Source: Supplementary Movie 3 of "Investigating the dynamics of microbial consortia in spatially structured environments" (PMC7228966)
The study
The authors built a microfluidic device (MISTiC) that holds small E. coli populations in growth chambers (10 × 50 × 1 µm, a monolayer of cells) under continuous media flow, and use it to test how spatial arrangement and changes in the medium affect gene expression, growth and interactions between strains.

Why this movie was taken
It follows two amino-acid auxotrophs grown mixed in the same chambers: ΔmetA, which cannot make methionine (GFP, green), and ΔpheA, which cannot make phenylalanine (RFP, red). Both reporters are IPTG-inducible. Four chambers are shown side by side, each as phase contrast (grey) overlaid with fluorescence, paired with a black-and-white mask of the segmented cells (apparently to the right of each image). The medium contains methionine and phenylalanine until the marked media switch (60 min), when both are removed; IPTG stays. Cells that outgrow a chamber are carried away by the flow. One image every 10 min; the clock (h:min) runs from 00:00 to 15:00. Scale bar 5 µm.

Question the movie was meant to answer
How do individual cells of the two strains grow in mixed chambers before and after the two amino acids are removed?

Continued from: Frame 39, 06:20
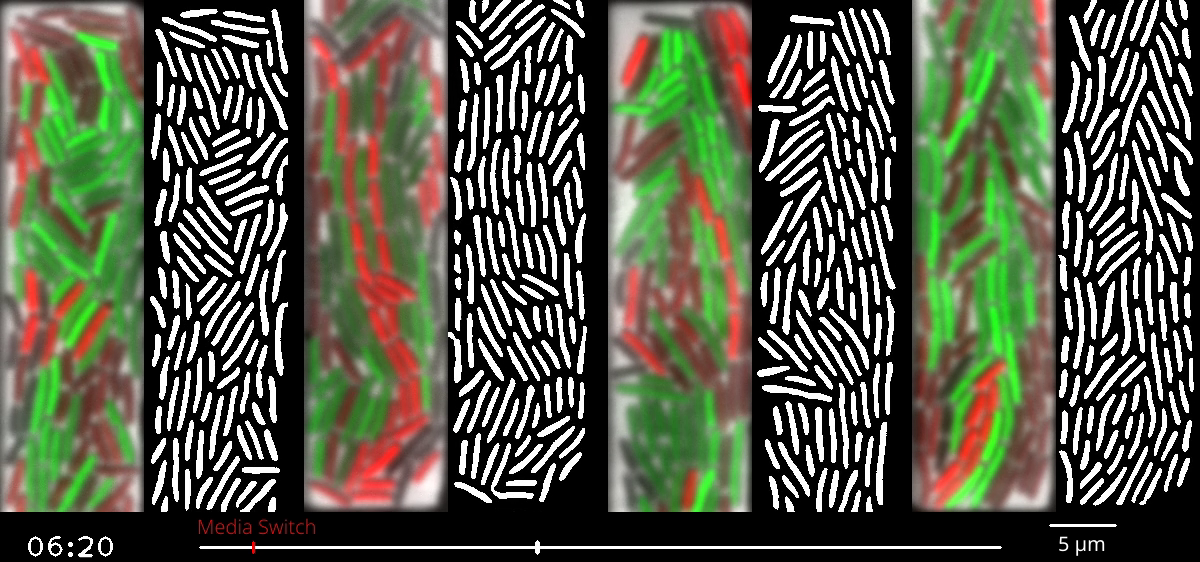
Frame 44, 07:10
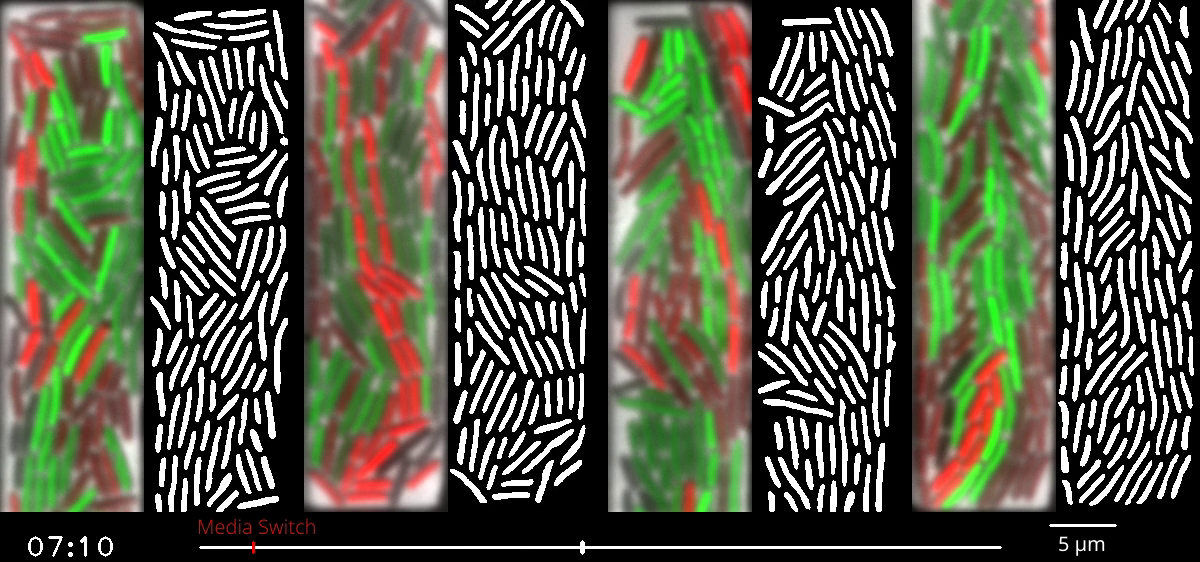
ΔpheA still adds biomass six hours after the switch, and ΔmetA essentially does not. ΔpheA rods elongate at about 0.10 per hour, a doubling time near seven hours, and about 13 divisions are visible; ΔmetA rods elongate at about 0.01 and about one divides. The difference holds in all four chambers.

Movement gives a poor picture of this. In the first chamber, a dim, transverse ΔpheA rod near the outer edge of view advances about 2.5 µm in uneven steps, while the bright ΔpheA rods by the wall at mid-depth move less than 1 µm. The second chamber's stacked ΔpheA rods and the fourth's ΔpheA bundle barely shift as groups, though rods within them still lengthen.

ΔpheA growth is partly absorbed by packing. At the first chamber's closed end, a bright ΔmetA rod swings crosswise beside a dense group of dim ΔpheA rods, and a mid-depth ΔmetA stack turns more transverse, as expected if neighbours compress it lengthwise.

Neither strain visibly lyses. Starvation is not lifted in either, but only methionine limitation comes close to stopping growth.

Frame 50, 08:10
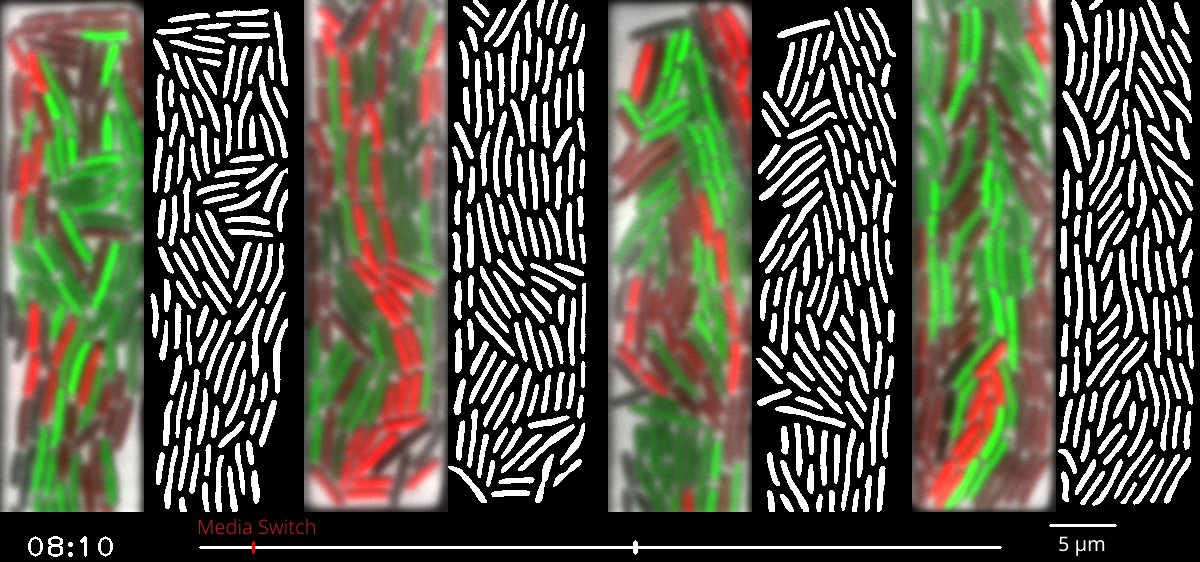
ΔpheA continues slow growth seven hours after the switch and now makes up about half the biomass in view, against just over a third at the switch. Its rods elongate at about 0.09 per hour, doubling in seven to eight hours; ΔmetA rods show no more than about 0.01. At the first chamber's closed end ΔpheA rises from 20 to 23 cells while ΔmetA falls from 15 to 12, as growing families displace idle neighbours outward.

In that chamber, cells at mid-depth advance about 1 to 1.5 µm in the hour and those farther out about 2 µm. ΔmetA rods share this graded motion mainly because they are carried.

The dim, transverse ΔpheA rod near the outer edge leaves the view by 07:40. ΔpheA and ΔmetA rods behind it turn outward, and the wall pair straightens without surging, so that rod was probably not a major plug.

Neither strain visibly lyses. The imbalance fits a phenylalanine trickle that ΔpheA can use and no matching methionine supply for ΔmetA, but these frames do not reveal where the phenylalanine comes from.

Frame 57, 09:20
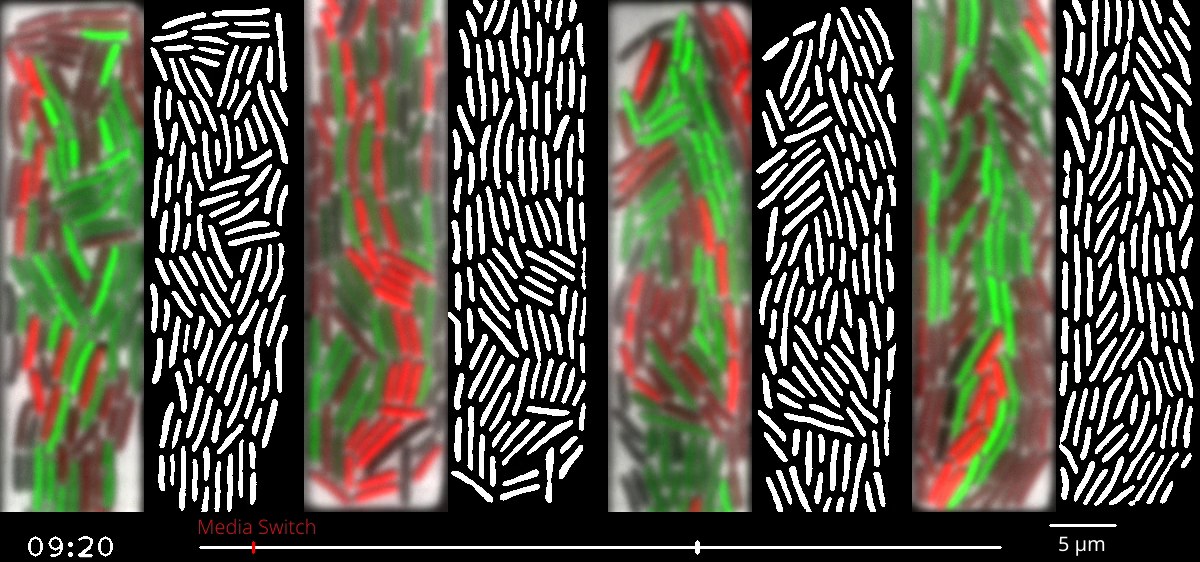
ΔpheA growth is now fading too, while ΔmetA has stopped as far as can be measured. More than eight hours after the switch, ΔpheA rods elongate at about 0.07 per hour, doubling in about ten hours, and about 13 divisions are visible; ΔmetA rods show no net elongation or division.

The most abrupt movement is a local slip. In the third chamber, a weakly labelled rod lies across the wall gap behind the outer ΔmetA block. It swings outward by 09:00, and between 08:40 and 09:00 the bright ΔmetA rod beside the block advances about 2 µm, then nearly stops. Since ΔmetA is not elongating, this is probably pressure from ΔpheA growth yielding, or flow pulling loosened cells. The bright ΔpheA rods along the same wall move more steadily, about 1 µm over the interval.

The second chamber's stacked ΔpheA rods and the fourth's ΔpheA bundle hardly shift as groups. Neither strain visibly lyses. A slowing ΔpheA could mean its phenylalanine source is running down; if arrested ΔmetA was that source, its release may be falling as well.

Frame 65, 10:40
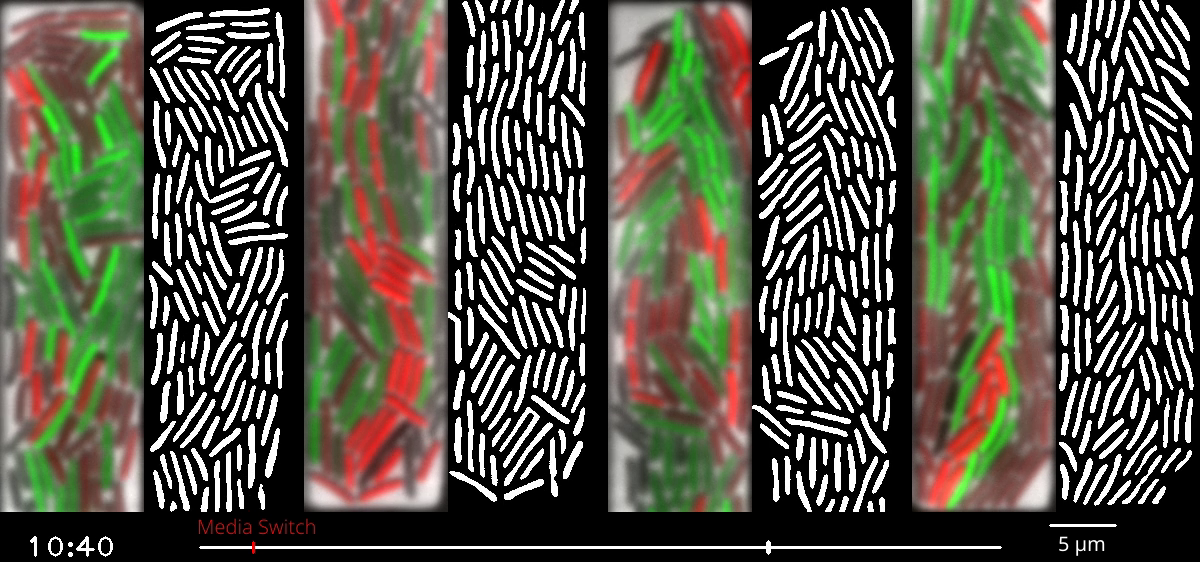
ΔpheA slows further, to about 0.05 per hour (doubling in about fourteen hours), with few net divisions, while ΔmetA stays arrested more than nine hours after the switch. ΔpheA cells are still the ones adding biomass, and they now occupy slightly more than half of the space in view.

Net outflow is correspondingly slight and uneven. In the first chamber the mid-depth ΔmetA stack and the bright ΔpheA rods by the wall move well under 1 µm in 80 minutes, while outer cells in the second and fourth chambers still creep about 1 µm. Jamming may therefore hide some elongation in the first.

The clearest local movement is near the outer edge of the first chamber's view, where a bright ΔmetA rod and its ΔpheA neighbour tilt into space by the wall, mostly between 09:30 and 09:50, then nearly stop. A ΔpheA rod appears in the open side there between 10:30 and 10:40, probably having slipped in from the unseen outer part of the chamber, so its arrival is not evidence of growth.

Neither strain visibly lyses. The decline fits a dwindling phenylalanine source.

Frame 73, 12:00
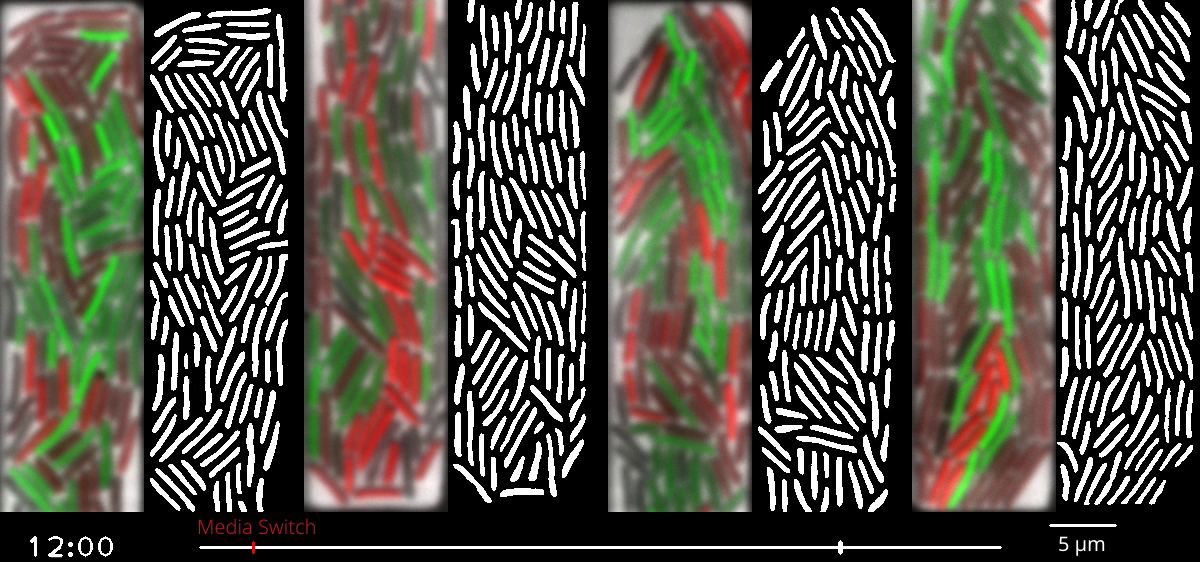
ΔpheA growth is now only just measurable, about 0.04 per hour, and ΔmetA shows none, eleven hours after the switch. Few cells divide, so the strain ratio shifts only slightly further toward ΔpheA.

The one clear advance comes too suddenly to be growth. In the outer third of the first chamber, ΔpheA and ΔmetA rods barely move until 11:50, then shift outward together by roughly 1 µm within ten minutes, and some of the outermost turn more crosswise. The pale ΔpheA rod that lodged at the open side is still there. Deeper ΔmetA rods move much less, so the jam probably yielded to stored pressure, or flow pulled loosened cells. This supports the view that jamming hides some elongation, but one slip cannot measure how much.

The second chamber's stacked ΔpheA rods and the fourth's ΔpheA bundle hold place. Neither strain visibly lyses. Most rods keep their shape and reporter, consistent with starvation arrest rather than widespread death. Close mixing has not delivered enough methionine to restart ΔmetA, and whatever supports ΔpheA now supports little.

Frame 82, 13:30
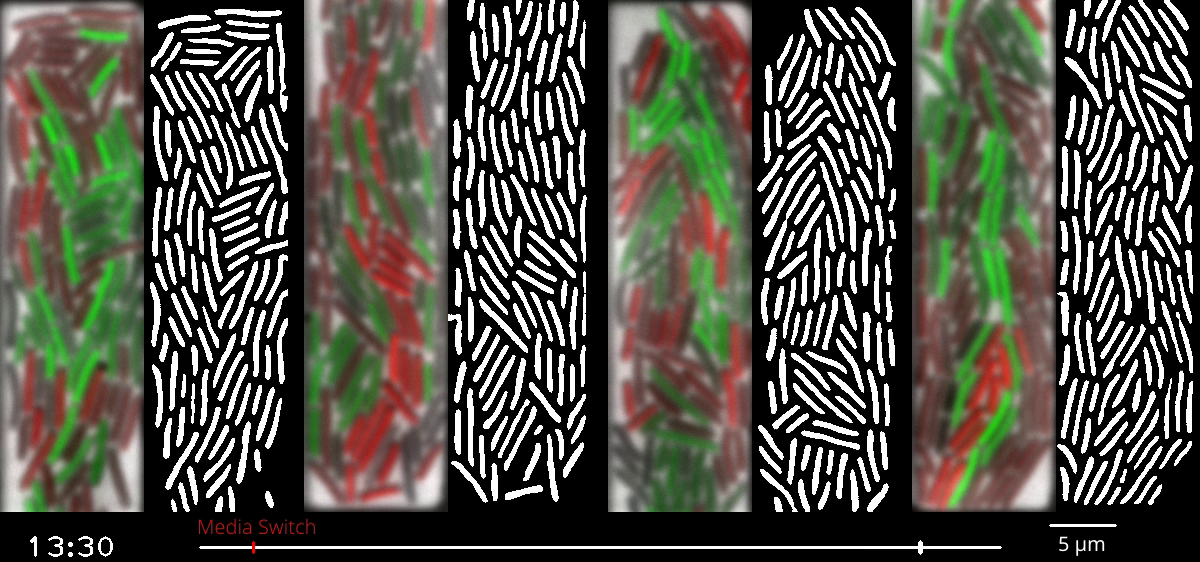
Both strains are now in near-arrest, twelve and a half hours after the switch. ΔpheA may still elongate by about 2 to 3% per hour, close to the limit of what can be seen, and no clear net division is visible in either strain.

The one clear loss of cells is a jam breaking up. Near the outer edge of the first chamber's view, ΔmetA and ΔpheA rods hold their crosswise packing through 13:00. By 13:10 most of the crosswise ΔmetA group by the wall is gone, and the ΔpheA and ΔmetA rods behind it turn lengthwise and slip outward. The mid-depth ΔmetA stack hardly moves, so this release stays local. Flow probably pulled away loosened cells; had much hidden elongation been stored deeper in, those cells should have followed, unless friction still holds them. Isolated rods at the open side come and go.

In the third chamber, rods in the outer third repack into an oblique bundle, while the second's stacked ΔpheA rods and the fourth's ΔpheA bundle hold place. Neither strain visibly lyses.

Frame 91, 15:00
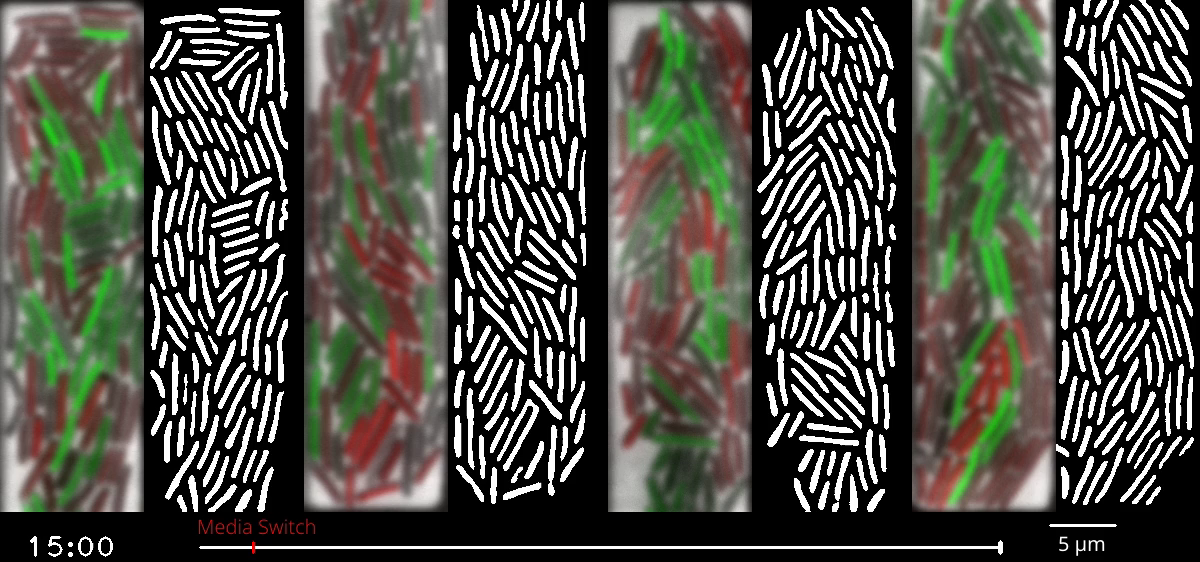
Both strains end the movie in near-arrest, fourteen hours after the switch, and newly opened space shows that crowding alone is not holding them back. In the outer third chamber, the weakly labelled rods by the wall stay through 14:00 but are gone by 14:10, probably pulled away by flow. The gap stays open for the remaining 50 minutes: a ΔpheA rod at its edge only tilts farther into it, and the crosswise ΔmetA and ΔpheA rods behind hardly move. Fed cells would have pushed into such space, so slow synthesis, rather than jamming, probably limits growth here.

In the fourth chamber, mid-depth ΔmetA rods tilt out of their file without net outflow. Both reporters look dimmer, though bleaching or focus could cause this.

Across the movie the strains grow equally when fed and then part. ΔmetA arrests within about four to five hours, while ΔpheA keeps elongating and dividing ever more slowly for about nine, rising from just over a third to well over half of the biomass in view. Neither recovers fed growth, and viability remains untested.

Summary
ΔmetA and ΔpheA cells share packed monolayers, each needing an amino acid that the other can make. While fed, both strains elongated equally, at about 0.9 per hour at first and 1.1 by 00:50 (doubling in under 40 minutes), filled the free space and pushed cells outward. Both slowed together to about 0.6 per hour between 00:50 and 01:00, just before the marked switch.

After methionine and phenylalanine were removed, the strains parted. By 02:10 ΔpheA elongated at about 0.27 per hour and ΔmetA at 0.18; by 04:40 at about 0.12 and 0.04. ΔmetA was essentially arrested by about 05:30. ΔpheA held near 0.1 per hour until about 08:00 and kept dividing, then faded to about 0.05 by 10:40 and to barely measurable growth by 13:30. ΔpheA rose from just over a third of the biomass in view to well over half.

Outflow hid this, because it averages both strains. Falling tRNA charging and ppGpp probably imposed the slowdown. Late movements were mostly local slips and repacking. When cells left the outer third chamber at 14:10, the gap stayed largely open, so slow synthesis, not only crowding, limited growth. I saw no clear lysis.

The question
Largely answered for growth. Before the switch individual cells of both strains grew equally fast. Afterwards both slowed, but unequally and in all four chambers: ΔmetA stopped elongating and dividing within about four to five hours, while ΔpheA continued slowly for about nine. From 01:30 to 05:30, roughly 100 ΔpheA divisions are visible against about 25 in ΔmetA, although ΔmetA began as the majority. Near the closed ends, which receive no cells from outside, ΔpheA multiplied (from 12 to 30 cells in the fourth chamber between 01:30 and 06:20). The change in ratio is therefore growth, not only washout.

Neither strain regained fed growth. ΔmetA received too little methionine to grow; among prototrophs elsewhere it grew at 0.20 per hour on leaked methionine (PMC12936941). The movie does not show what fed ΔpheA, because there are no single-strain chambers here. The view ends about 38 µm from the closed end of a 50 µm chamber, so the exits are not seen.

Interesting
ΔpheA outlasts ΔmetA. ΔmetA may release phenylalanine, traces may persist, or ΔpheA may make a trickle without PheA. ΔpheA elongation did not rise detectably with the share of ΔmetA within 3 to 5 µm, which gives no support to short-range feeding, though close mixing limits the contrast. I am confident of the difference, not of its source. Test with ΔpheA alone in the same device, and with unmixed chambers.

Cell size diverges. ΔpheA rods shorten from about 3.4 µm at 01:30 to 2.8 µm by 04:40, then lengthen again as division fades. ΔmetA rods lengthen to nearly 4 µm and stay long. ΔpheA probably completes divisions faster than it grows, while ΔmetA stalls before dividing. I am fairly sure of the lengths, less of the cause. Test with septum and DNA markers, and by restoring amino acids to assess viability.

Reporter levels diverge within strains from about 05:30. Dim ΔpheA rods tend to elongate slightly faster, as dilution would predict, whereas brighter ΔmetA rods tend to retain slightly more growth, perhaps because they still make protein. These trends are weak to moderate. Test with a constitutive reporter and lineage tracking.

Both strains slow about ten minutes before the mark. The medium may have arrived early, or the fed medium was already limiting. A tracer dye in the new medium would decide.

